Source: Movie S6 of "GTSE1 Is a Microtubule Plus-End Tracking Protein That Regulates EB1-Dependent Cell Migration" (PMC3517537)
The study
The authors examine where GTSE1 sits in human cells, how it relates to microtubules and to EB1 (a protein that binds growing microtubule ends), and what it does in cell migration and focal adhesions.

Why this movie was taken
GTSE1 contains two short neighbouring "SKIP"-like (SxLP) motifs, resembling sequences that bind EB1 in other proteins. The movie shows live U2OS cells (clonal line GTSE1 Sk 202) expressing, from a bacterial artificial chromosome, GTSE1-GFP with both motifs mutated (L511N P512N L522N P523N). A companion movie shows the wild-type GTSE1-GFP line. Single greyscale panel; the signal is the mutant GTSE1-GFP, with no separate microtubule or DNA marker mentioned. Imaged at 37 °C on a Deltavision system with a 60× or 100× objective (which one is not stated). The printed clock runs from 0 to about 30 s over 31 frames, about 1 s apart. Scale bar 30 µm. The label "W=520" is probably the imaging channel.

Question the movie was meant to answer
Where is GTSE1-GFP found, and how does its signal behave over time, when these two motifs are mutated?

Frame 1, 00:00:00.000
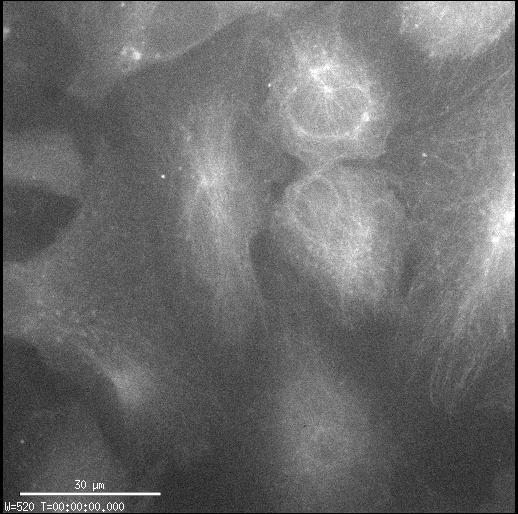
Microtubules in an interphase U2OS cell grow outward, mostly from the centrosome, and their plus ends switch between growth and shrinkage. EB1 binds the freshly added tubulin at each growing end and recruits partners carrying short SxIP-type motifs. Such partners exchange rapidly, so in live cells they appear as comets that move with the growing end and vanish when growth stops. Here both candidate EB1-binding motifs of GTSE1 are mutated, so the movie asks whether the protein can still ride growing ends, and whether it keeps any other attachment to microtubules.

At the start, mutant GTSE1 still binds a filament network, almost certainly microtubules given its layout, though no tubulin marker confirms this. In one compact cell, fine filaments fan from a bright focus at the nuclear edge, probably the centrosome, across the nucleus and crowd around its rim. A large spread neighbour has long, gently curving filaments reaching toward its edge. Much of the protein is also diffuse in the cytoplasm, and amounts differ between cells. The cells look to be in interphase, with no spindle visible. I see no clear field of comets, but a noisy still cannot rule out end tracking; movement over the next seconds is the real test.

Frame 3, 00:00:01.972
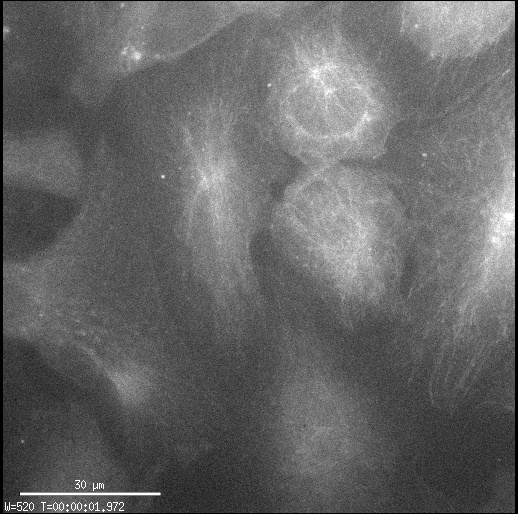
Mutant GTSE1 stays bound along the filaments: the long curved ones near the edge of the spread cell keep their course and stay labelled along much of their length. That fits attachment to the microtubule lattice rather than only to growing ends, though individual GTSE1 molecules could still be swapping on and off unseen. In the compact cell, the presumed centrosomal focus and the filament-rich nuclear rim also persist.

The filaments fanning over that nucleus keep the same pattern too, and neither they nor those in neighbouring cells gain or lose label by more than the camera noise in two seconds. There is no sign of a burst of binding or release.

I see no convincing set of comets moving outward. In cultured cells, plus ends typically grow about 0.2–0.3 µm per second, so a tracking comet would have advanced only about half a micrometre. Weak end tracking could therefore still hide in the diffuse, noisy background, and a longer interval is needed.

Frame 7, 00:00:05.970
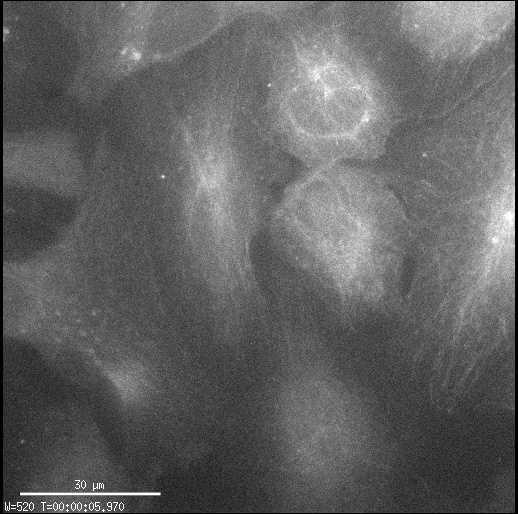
Mutant GTSE1 remains on the microtubule-like network for another four seconds without any visible redistribution toward growing ends. At typical plus-end speeds a comet should by now have moved about 1 µm, enough to follow, yet I can trace no population of short streaks advancing outward. The filaments near the spread cell's edge stay labelled along their length and keep their curved paths, and the presumed centrosomal focus and nuclear rim persist. This strengthens the case that the protein has a lattice attachment that does not need the two mutated motifs, probably through another region of GTSE1 or a partner. Weak or sparse tracking could still be lost in the diffuse pool.

The isolated bright puncta over and between cells stay put, so they are not end-tracking comets; they may be aggregates or vesicles. Filaments over the compact cell's nucleus keep their pattern, and their second-to-second flicker is no larger than camera noise, so it reports neither binding nor release. Fluorescence has fallen by about a tenth since the start in all cells alike, most likely through bleaching.

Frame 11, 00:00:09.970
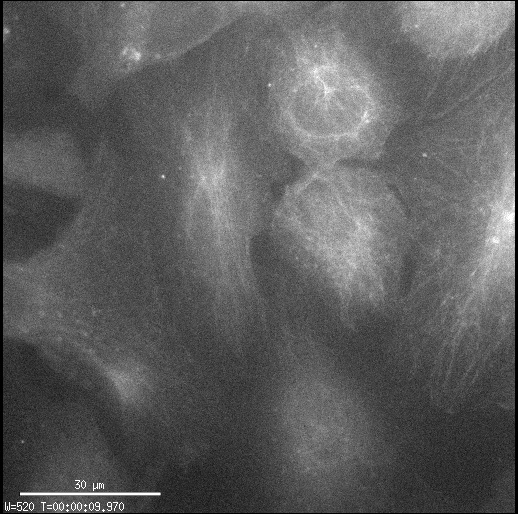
Mutant GTSE1 keeps its lattice-like distribution for a further four seconds, with no visible handover to growing ends. The long filaments of the spread cell and of the elongated cell on the other side of the compact pair stay labelled along their length. Over ten seconds, plus ends growing at typical speeds would have covered about 2–3 µm, yet I can follow no streaks moving outward. That makes robust end tracking unlikely here, though faint comets could still be lost in the diffuse pool.

The compact cell's presumed centrosomal focus is a convergence zone of two bright points about 5 µm apart, joined by a short bundle, with filaments fanning over the nucleus from the inner one. Both points have been present since the start and keep their places, so this is a standing feature of the network rather than fresh GTSE1 recruitment. Without a centrosome marker I cannot say which point, if either, is the centrosome.

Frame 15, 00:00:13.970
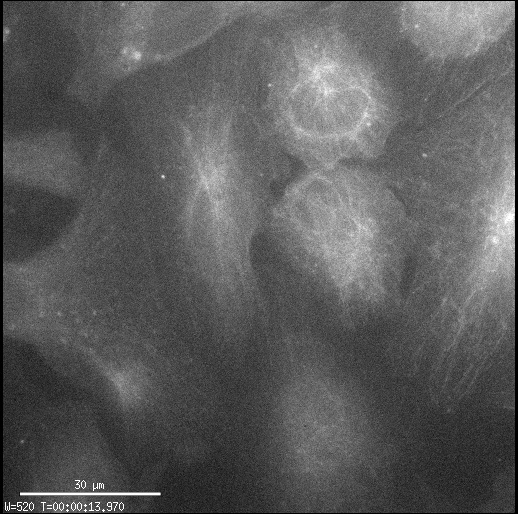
Mutant GTSE1 holds the same microtubule-like pattern through another four seconds, with no sign of moving onto growing ends. Filaments in the spread cell stay labelled along their length, and I can follow no outward-moving streaks. The bundle at the compact cell's convergence zone persists, so the lattice-bound signal is not being lost there.

One bright punctum does move: it separates from the compact cell's nuclear rim and sits about 1 µm out in the cytoplasm by the end. A single roundish body leaving slowly looks more like a vesicle or aggregate than a growing end, though its identity is unknown.

The labelled rim dips inward where the filaments converge, giving the nucleus a notched outline. In many cultured cells the centrosome sits in such a nuclear indentation, so the inner point is the likelier centrosome, though still unproven. The area over the nucleus is dimmer than the rim but no dimmer than the cytoplasm just outside it. These images collect light from above and below the nucleus, so they cannot show how well the mutant is excluded from it. The rim probably marks microtubules crowded around the nucleus rather than protein in the envelope itself.

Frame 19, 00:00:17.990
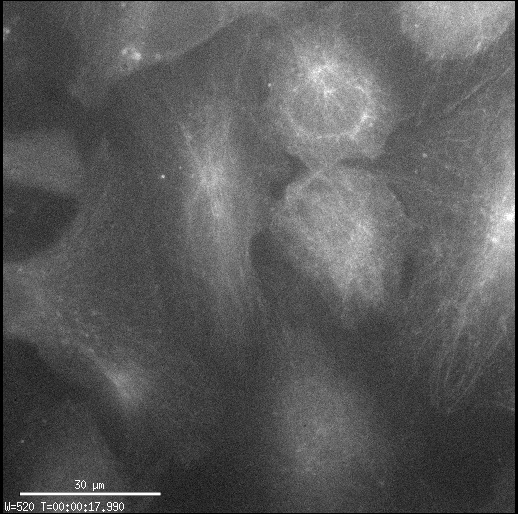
Mutant GTSE1 stays on the microtubule-like lattice in thin and thick parts of the cells alike, with no sustained outward run of streaks over these four seconds. In the flat margin of the spread cell, several long filaments can be followed as continuous curved lines almost to the edge, where some converge on a common point. A protein confined to growing ends would mark short terminal segments, so this continuous labelling again points to lattice binding.

The strength of labelling barely changes in the margin, in the thin region facing the compact pair or over the two compact nuclei. GTSE1 is therefore not visibly shifting from one microtubule population to another. What does change, slowly, is the filaments themselves: neighbouring lines bend and shift slightly against each other, as microtubules in a living cell do.

The upper compact cell keeps its convergence zone, labelled rim and nuclear notch, and the punctum that left the rim now pauses just outside it.

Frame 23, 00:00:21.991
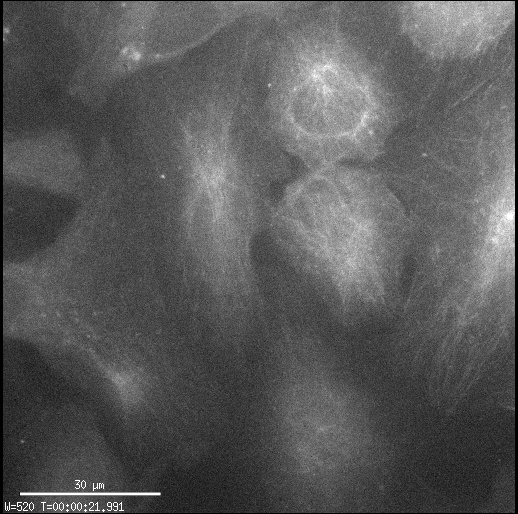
Mutant GTSE1 is still spread along the microtubule-like network, and over these four seconds I can follow no streaks advancing steadily outward. Growing ends typically advance about 1 µm in this time, so robust end tracking remains unlikely, although faint comets could be hidden.

In the upper compact cell, filaments still fan from the convergence zone across the nucleus, and in the lower one curved filaments still edge part of the nucleus. The long filaments at the spread cell's margin lose roughly a tenth of their contrast but keep their curved layout. With no matching gain clearly seen elsewhere, GTSE1 does not appear to be moving between microtubule populations; slight filament movement or focus drift could explain so small a change.

The clearest movement is the punctum beside the upper cell's nuclear rim, which jumps nearly 2 µm farther out after its pause. Pause-and-step motion is typical of motor-driven cargo and unlike the steady advance of a growing end, so it is probably a vesicle or aggregate.

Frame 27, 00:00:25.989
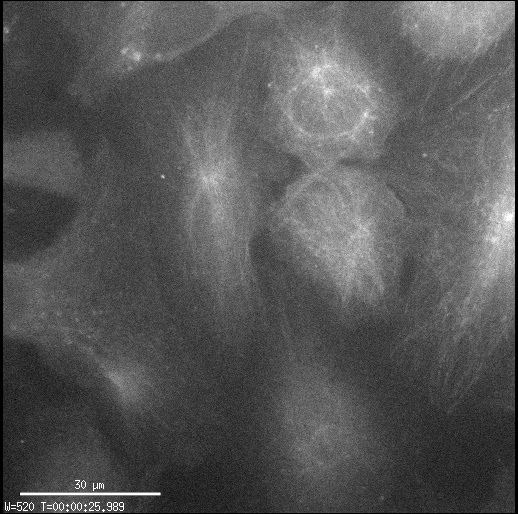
Mutant GTSE1 keeps labelling the microtubule-like network, and I still see no population of streaks advancing steadily outward. Long filaments remain labelled along their length in the spread cell's margin and in its thin region beside the upper compact cell.

The elongated cell shows a different organisation: filaments run both ways along the cell from a small bright focus that has been there since the start. This is probably its centrosome region, with microtubules aligned to the cell's long axis. The focus may be bright simply because microtubules are crowded there, so it need not mean that GTSE1 binds the centrosome itself.

In the upper compact cell, the filaments over the nucleus, the rim and both bright points persist, with no sign of GTSE1 release. The punctum outside the rim shifts slightly back and forth without net progress, again unlike a growing end. The dim cell below the compact pair also keeps a short bright convergence, present from the beginning; its nature is uncertain.

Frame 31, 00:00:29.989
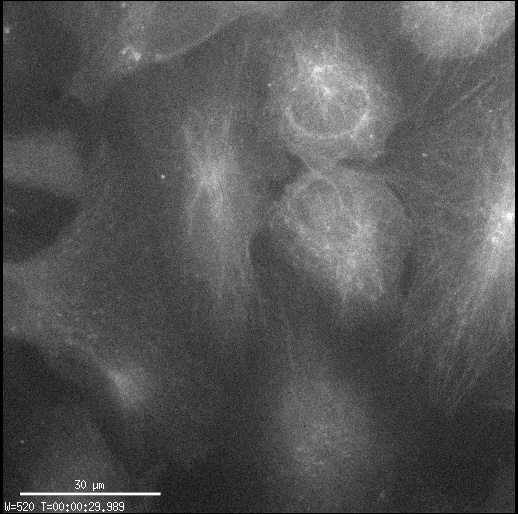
Mutant GTSE1 ends the movie as it began, on a microtubule-like lattice with no population of streaks moving outward. Over 30 seconds, plus ends growing at typical speeds would advance about 6–9 µm, though individual growth runs may be shorter. The protein therefore shows no robust end tracking here, while its lattice binding evidently survives without the two motifs. In the companion wild-type movie, comets advance at about 0.27 µm per second in many cells, which makes the mutated motifs the likely reason they are missing. Comets about half as bright as the wild type's should still have shown here; only much fainter tracking could be hidden.

In this last interval, filaments still fan from the upper compact cell's inner bright point across its nucleus, and curved filaments edge the lower cell's nucleus. The elongated cell keeps its focus and long filaments. The punctum moves about 1 µm more, ending some 4 µm from its starting place on the nuclear rim. Meanwhile the network has rearranged a little through small bends and shifts. Stable labelling does not mean stable binding: GTSE1 molecules could exchange rapidly on these filaments, which photobleaching recovery would test.

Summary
Microtubules organise the interphase cytoplasm, and their growing ends recruit EB1, which in turn recruits partners carrying short motifs. Those partners then move with the ends as comets. GTSE1 with both candidate motifs mutated does not visibly behave this way. At 0 s it already labels a microtubule-like network over a diffuse pool, and it still does at 30 s. In the upper compact cell, filaments converge at a notch in the nucleus and crowd its rim throughout. In the spread cell, long curved filaments stay labelled along much of their length to near the margin. No population of streaks advances outward, although ends growing at typical speeds could cover 6–9 µm in this time. Labelling strength in each region changes little and slowly, while the filaments themselves bend and shift slightly, so the network rearranges a little over 30 s. One punctum leaves the upper compact cell's nuclear rim and moves about 4 µm in steps and pauses, probably as a vesicle or aggregate. Displayed signal falls by about a fifth in all cells, most likely through bleaching. The mutant therefore probably keeps a lattice attachment independent of these motifs.

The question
Mutant GTSE1-GFP is found along microtubule-like filaments, at their convergence zones and around the nucleus, with a diffuse pool. Over 30 s this pattern persists without a population of outward comets. In the companion wild-type movie, taken at the same interval, comets are obvious even in single frames and several hundred runs can be followed, at about 0.27 µm per second; here only a handful of isolated spots make short directed runs. Comets half as bright as the wild type's should still have been seen, so robust end tracking is lost, although tracking at about a third of that brightness or less could be hidden. The wild-type movie after EB1 depletion looks much the same, with filaments but no clear comets, which fits the motifs acting through EB1. Another companion movie shows purified GTSE1-GFP along microtubules grown from purified tubulin, so direct lattice binding is plausible here. Microtubule identity is inferred from layout, and GTSE1 levels in the mutant and wild-type lines have not been matched.

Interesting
1. Two bright points about 5 µm apart lie at the upper compact cell's convergence zone from 0 to 30 s. They could be separating duplicated centrosomes, or one centrosome plus a microtubule bundle. Confidence is low; centrin or γ-tubulin staining with a cell-cycle marker would decide.

2. Mutant GTSE1 marks the perinuclear rim and some long filaments strongly (0–30 s). It may prefer certain microtubules, such as long-lived ones, or these regions may simply hold more microtubules. A labelled rim also appears in a cell of the EB1-depletion movie, so it does not seem to need EB1. Confidence in a preference is low. The ratio of GTSE1 to tubulin, acetylated-tubulin staining and photobleaching recovery would separate preference from crowding and show whether binding is stable.

3. Neighbouring cells of a clonal line differ in brightness and filament clarity throughout. GTSE1 is known to vary through the cell cycle, so the differences could reflect cycle stage, but cell thickness and focus also contribute. Confidence is moderate for the difference, low for the cause. Z-stacks with a cell-cycle reporter would test it.

